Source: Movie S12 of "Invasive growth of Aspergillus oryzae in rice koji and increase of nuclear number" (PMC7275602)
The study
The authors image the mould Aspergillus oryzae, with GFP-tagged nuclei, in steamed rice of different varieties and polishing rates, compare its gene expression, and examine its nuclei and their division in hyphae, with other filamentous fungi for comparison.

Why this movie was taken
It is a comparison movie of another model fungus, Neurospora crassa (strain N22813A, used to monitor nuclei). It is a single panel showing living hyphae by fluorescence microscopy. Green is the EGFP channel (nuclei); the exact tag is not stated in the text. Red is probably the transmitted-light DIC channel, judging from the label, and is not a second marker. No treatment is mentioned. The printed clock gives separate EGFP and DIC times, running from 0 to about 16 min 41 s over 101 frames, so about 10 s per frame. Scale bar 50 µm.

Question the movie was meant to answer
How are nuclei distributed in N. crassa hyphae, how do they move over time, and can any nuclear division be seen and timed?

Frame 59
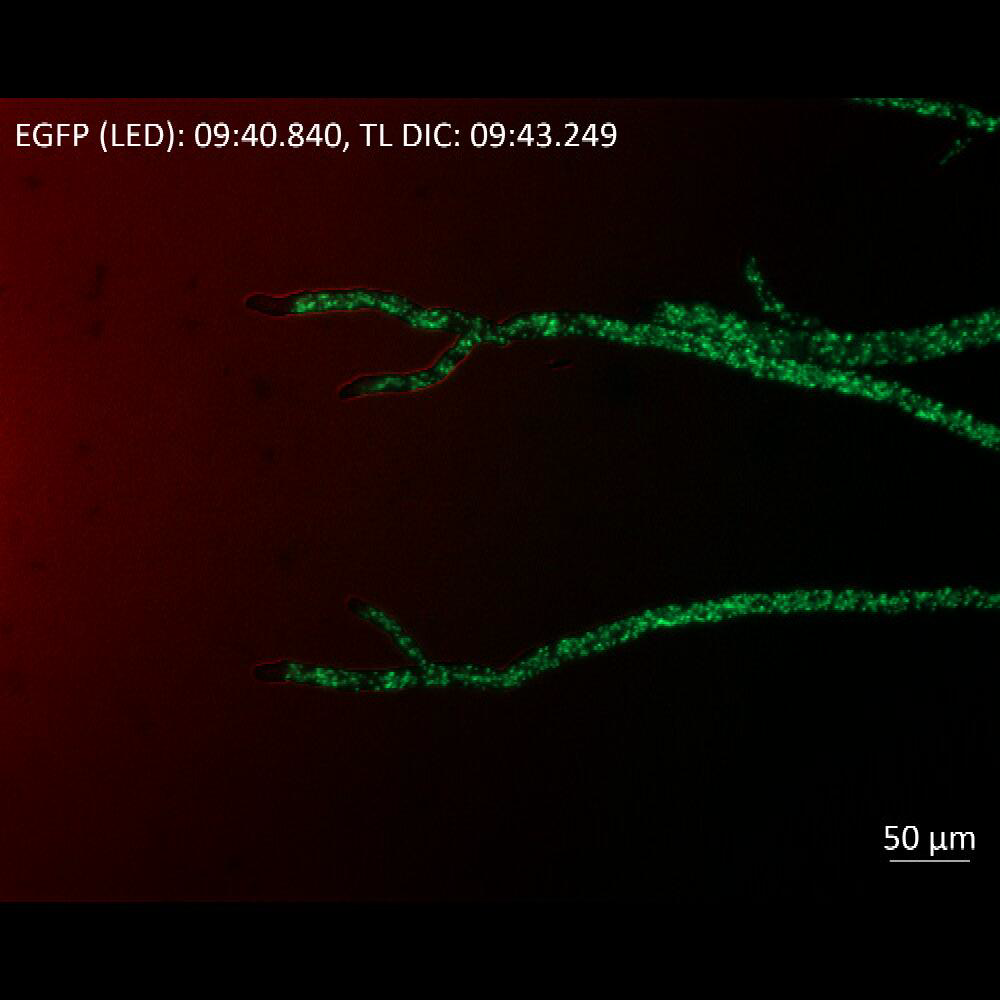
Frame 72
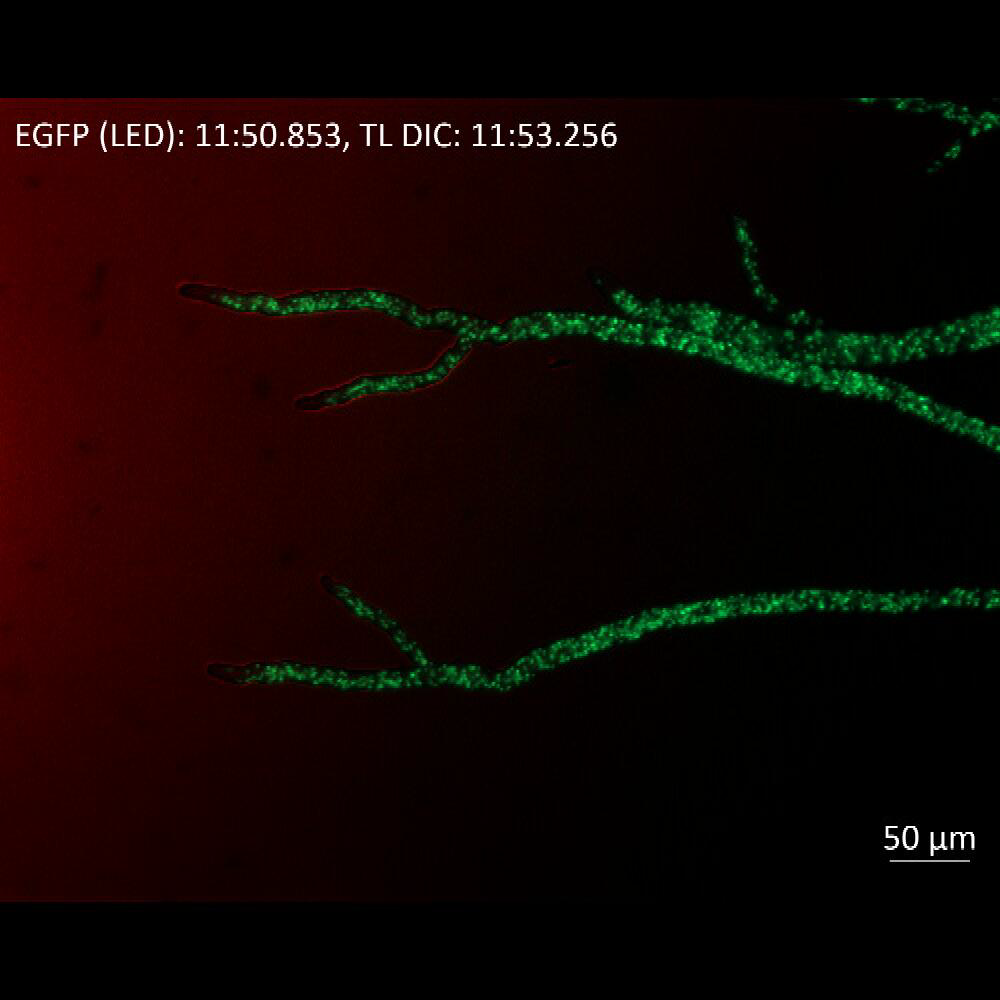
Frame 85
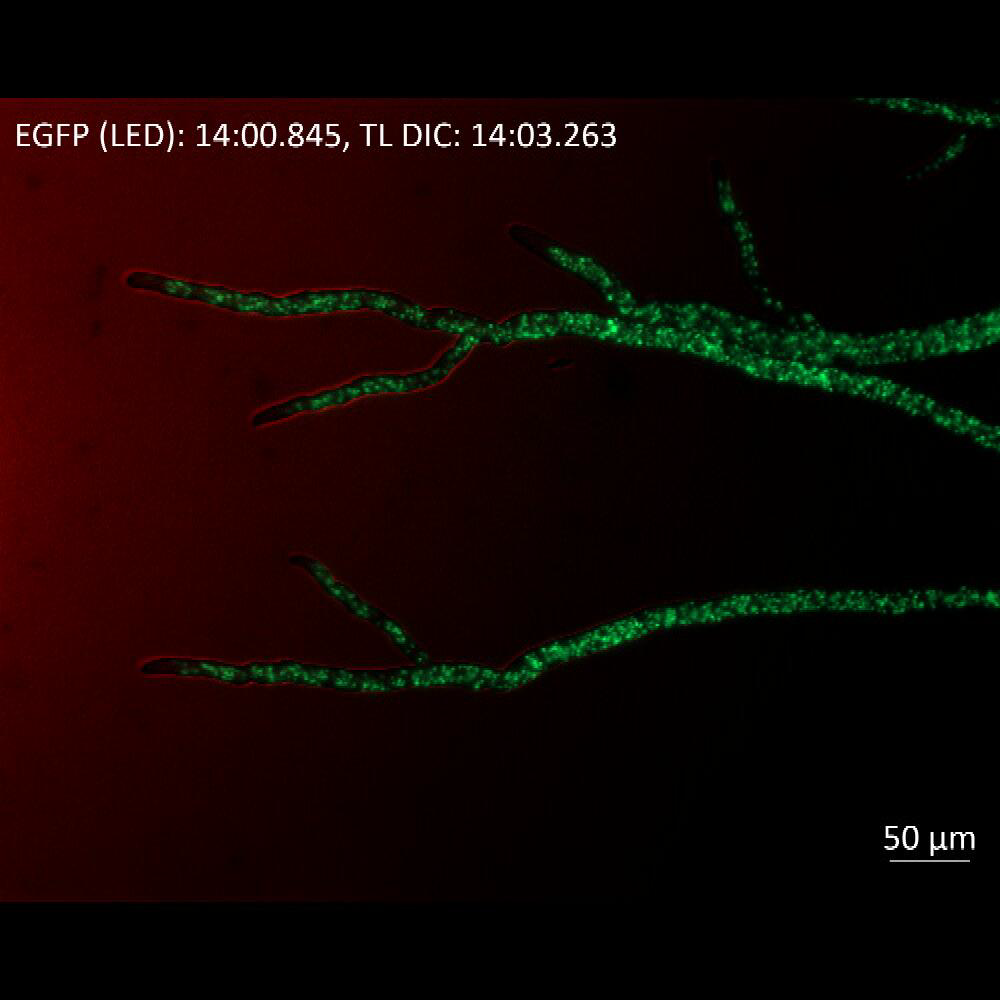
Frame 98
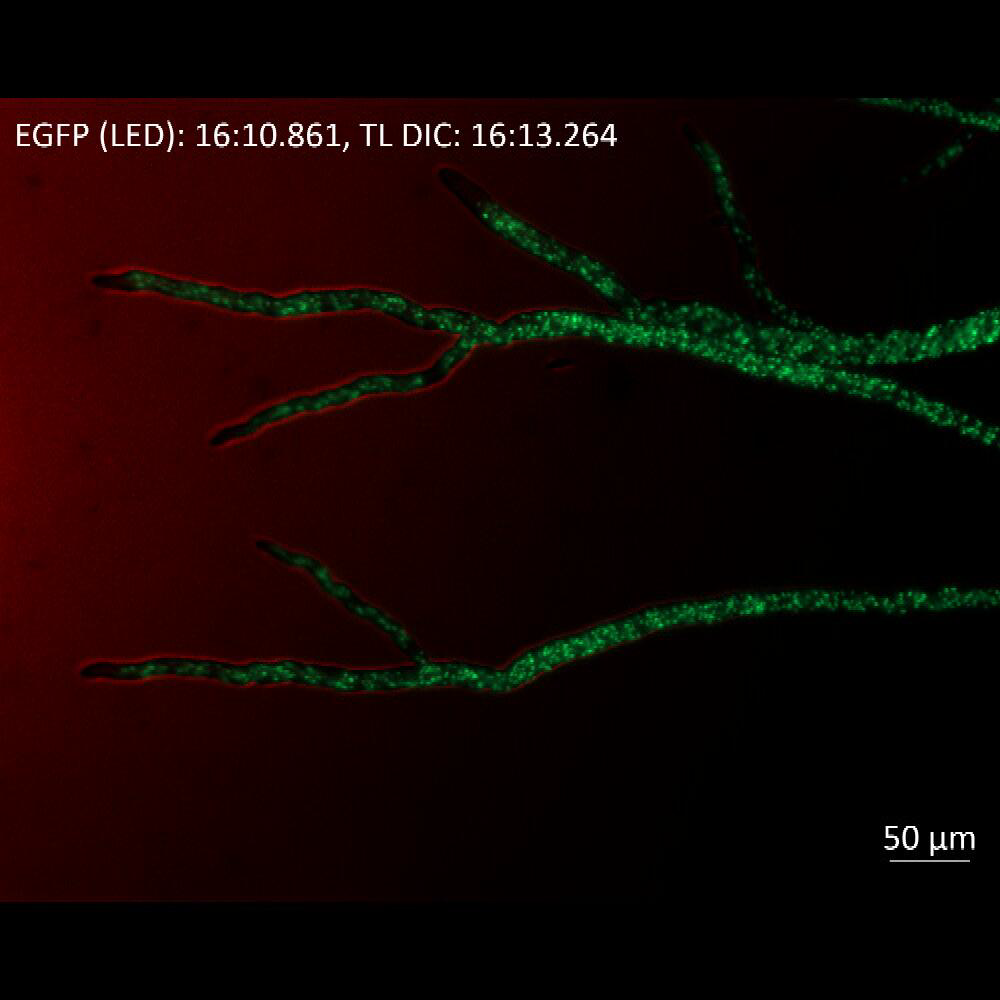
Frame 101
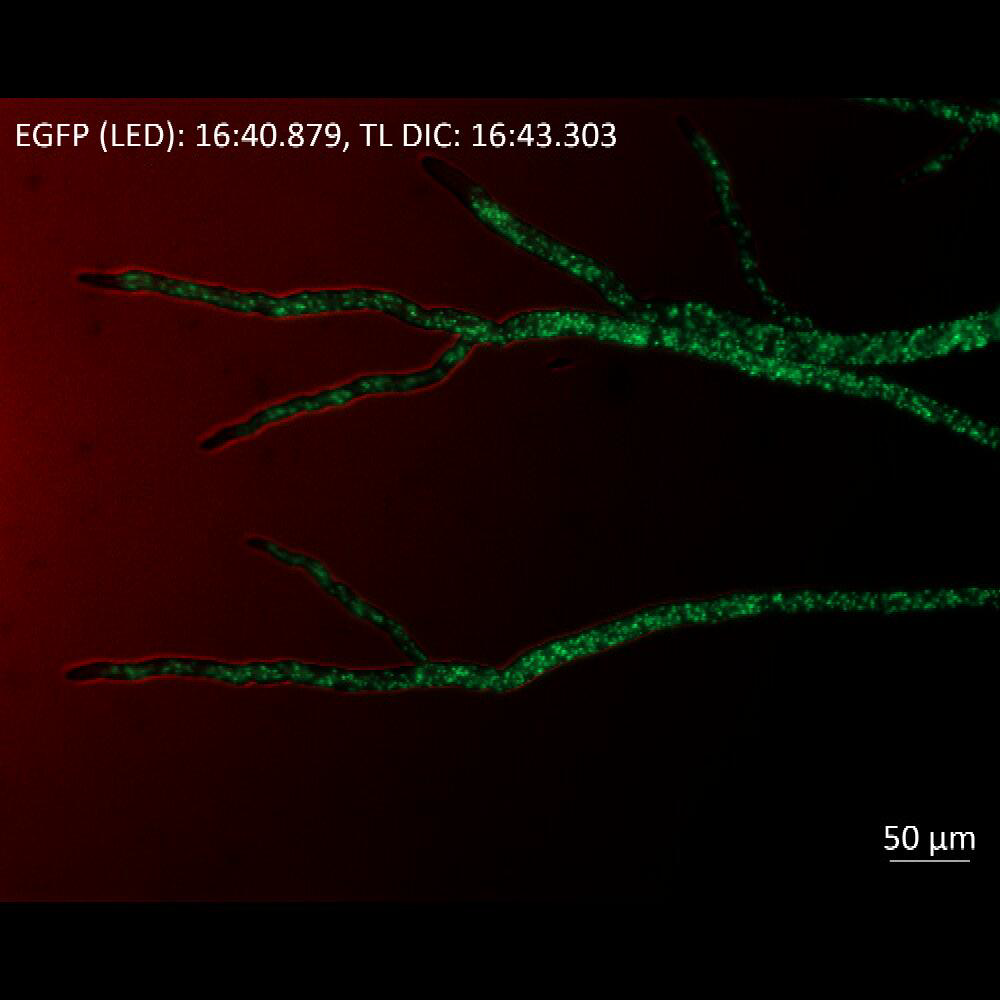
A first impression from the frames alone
One apex stalls, swells and regrows as a narrower tip, and nuclei crowd into the swelling behind the new neck. Seen: from about 13:20 the apex brakes, with least advance around 13:50 to 14:40, and turns blunt and slightly swollen. A narrower tip pushes out of the same end from about 15:10 to 15:30 and returns to about 0.3 µm/s. In the last frames the narrow tip is nucleus-free while nuclei fill the swelling right up to the neck. The branch a short distance back grows throughout. Known: wall expansion at a hyphal tip depends on vesicles delivered by the Spitzenkörper, and its loss slows and swells the tip. Inference: the growth centre was lost or weakened in one tip only and rebuilt smaller, since turgor and cytoplasm are shared with the branch that kept growing. The nuclei may be held at the neck by its size or by the rebuilt apical cytoskeleton, or may simply lag.

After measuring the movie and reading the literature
Fungal tip pauses, swells and regrows thinner
One of five well-tracked Neurospora hyphal tips slowed about three-fold for roughly 90 seconds, bulged and regrew as a thinner tube; the nuclei behind it came closer during the pause, and neither this movie nor a second one shows them being stopped at the new neck.

Two things cannot be tested here: whether the tip's growth centre dispersed, as nothing marks it, and whether blue light triggered the event, as there is no unlit control.

A growing Neurospora hypha extends from a smooth dome with a stretch free of nuclei behind it. Near the end of this movie one of five well-tracked tips breaks that pattern, as the first reader said. The upper main apex advances at 0.33 µm/s until frame 80, slows to about 0.1 µm/s for roughly 90 s, and recovers to 0.26 µm/s. While slow it bulges to about 12-13 µm, and a tip about 8 µm wide grows from its end. Four of four other tips, including its own side branch, do not stall, so the change is local. A speck ahead is not a visible barrier: the new tip crosses it straight.

Movie S13, the paper's other Neurospora film, shows the same shape sequence: the tip slows to 0.12 µm/s, swells, and regrows narrower at 0.37 µm/s. That makes two of two tracked events. The main movie's apices may also start with a pause and narrower regrowth, but I judge this by eye.

The nuclear part of the reading weakens. In the stalled tip the nuclei-free zone falls from about 25 to 19 µm and ends near 27 µm, with the same trend at three thresholds. The nuclei therefore stand at about their usual distance when filming ends; that places them at the neck, and crowding is slight. S13 continues longer: the leading nucleus moves past the shoulder at about 0.30, then 0.23, then 0.41 µm/s, and 16 detected spots lie beyond it by frame 47. That is at most brief slowing, not a block.

Evidence against a wider claim: in S13 the zone shrinks mostly before the stall and recovers only from about 19 to 23 µm by spot detection; my earlier larger recovery was a threshold artefact. Across five tips, zone length follows speed weakly or inconsistently. Bleaching could add to the late recovery in the main movie.

The best explanation, inferred, is brief loss and smaller reassembly of the growth centre. The nearest paper I opened shows N. crassa tips pausing and rounding as apical formin disappears, then resuming; another describes Spitzenkörper loss with slower isotropic growth on a similar timescale. The source paper reports none of this; Fig. 7d only includes the final narrow tip. It is a real further case of known behaviour, with a small nuclear detail fully seen in one tip. The main bulk-flow paper could not be opened.

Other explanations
1. Obstacle: about 8%. A blurred speck lies ahead; the tip bulges short of it and the regrown tip crosses it straight. An unseen obstacle is possible.
2. Blue-light or mounting stress as trigger of the same process: about 40% as contributor. For: LED exposure every 6-10 s; stalls in both N. crassa movies; early pauses by eye. Against: 4 of 4 equally exposed tips do not stall. Untested.
3. Local turgor loss: about 5%. The dome widens and the connected branch grows on.
4. Focus loss: about 3%. The outline stays sharp and the new tip emerges from it.
5. Aborted apical branching, or a pause tied to branch initiation: about 30%, compatible with the main reading. A side branch followed the early upper pause from about frame 22; the late event ends too soon to tell.
6. Nuclei blocked at the neck: about 8% for a block; about 25% for brief slowing (S13 dip to 0.23 µm/s).

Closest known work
NEAREST: PMC3265482 (opened): N. crassa BNI-1-GFP; before branch initiation tip extension transiently ceases, the tip rounds off, apical formin disappears, then growth resumes. Same arrest and recovery. Left as new: only the nuclear gap during such a pause.
PMC6613077 (opened): collision-free apical branching on agar; Spitzenkörper retracts and disappears, slower isotropic growth, then reappears, on a similar timescale. Differs: two tips form.
PMC3365027 (opened): coronin mutant alternates isotropic and hyphoid growth as the Spitzenkörper goes and returns; occasional disappearance in the CRN-1-GFP strain too.
PMC9882835 (opened): A. nidulans arrest and bulging with vesicle loss after obstacle or drug.
PMC12387980 (opened): collar and Spitzenkörper appear as elongation rises.
PMC2794216 (bulk flow propels nuclei in N. crassa): could not be opened.

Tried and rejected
Obstacle contact; drift and repeated frames; whole-colony slowing; nuclear jam. My own earlier claim that the S13 gap recovers to 36 µm was a threshold artefact: at thresholds 70-90 it recovers only to about 22-23 µm, and by spot detection from about 19 to about 23 µm. The apparent S13 front halt at 48 µm also vanishes with spot detection. Gap-versus-speed correlation across tips: Spearman about 0.3-0.45 (stalled tip), 0.04-0.2 (lower main), -0.28 to 0.5 (side branch), 0.3-0.6 (lower branch), 0.4-0.8 (second upper branch, confounded by time). Other gaps dip without a comparable stall (side branch about 11-13 µm near frame 63 at two of three thresholds). Automatic tracking of frames 1-15 failed.

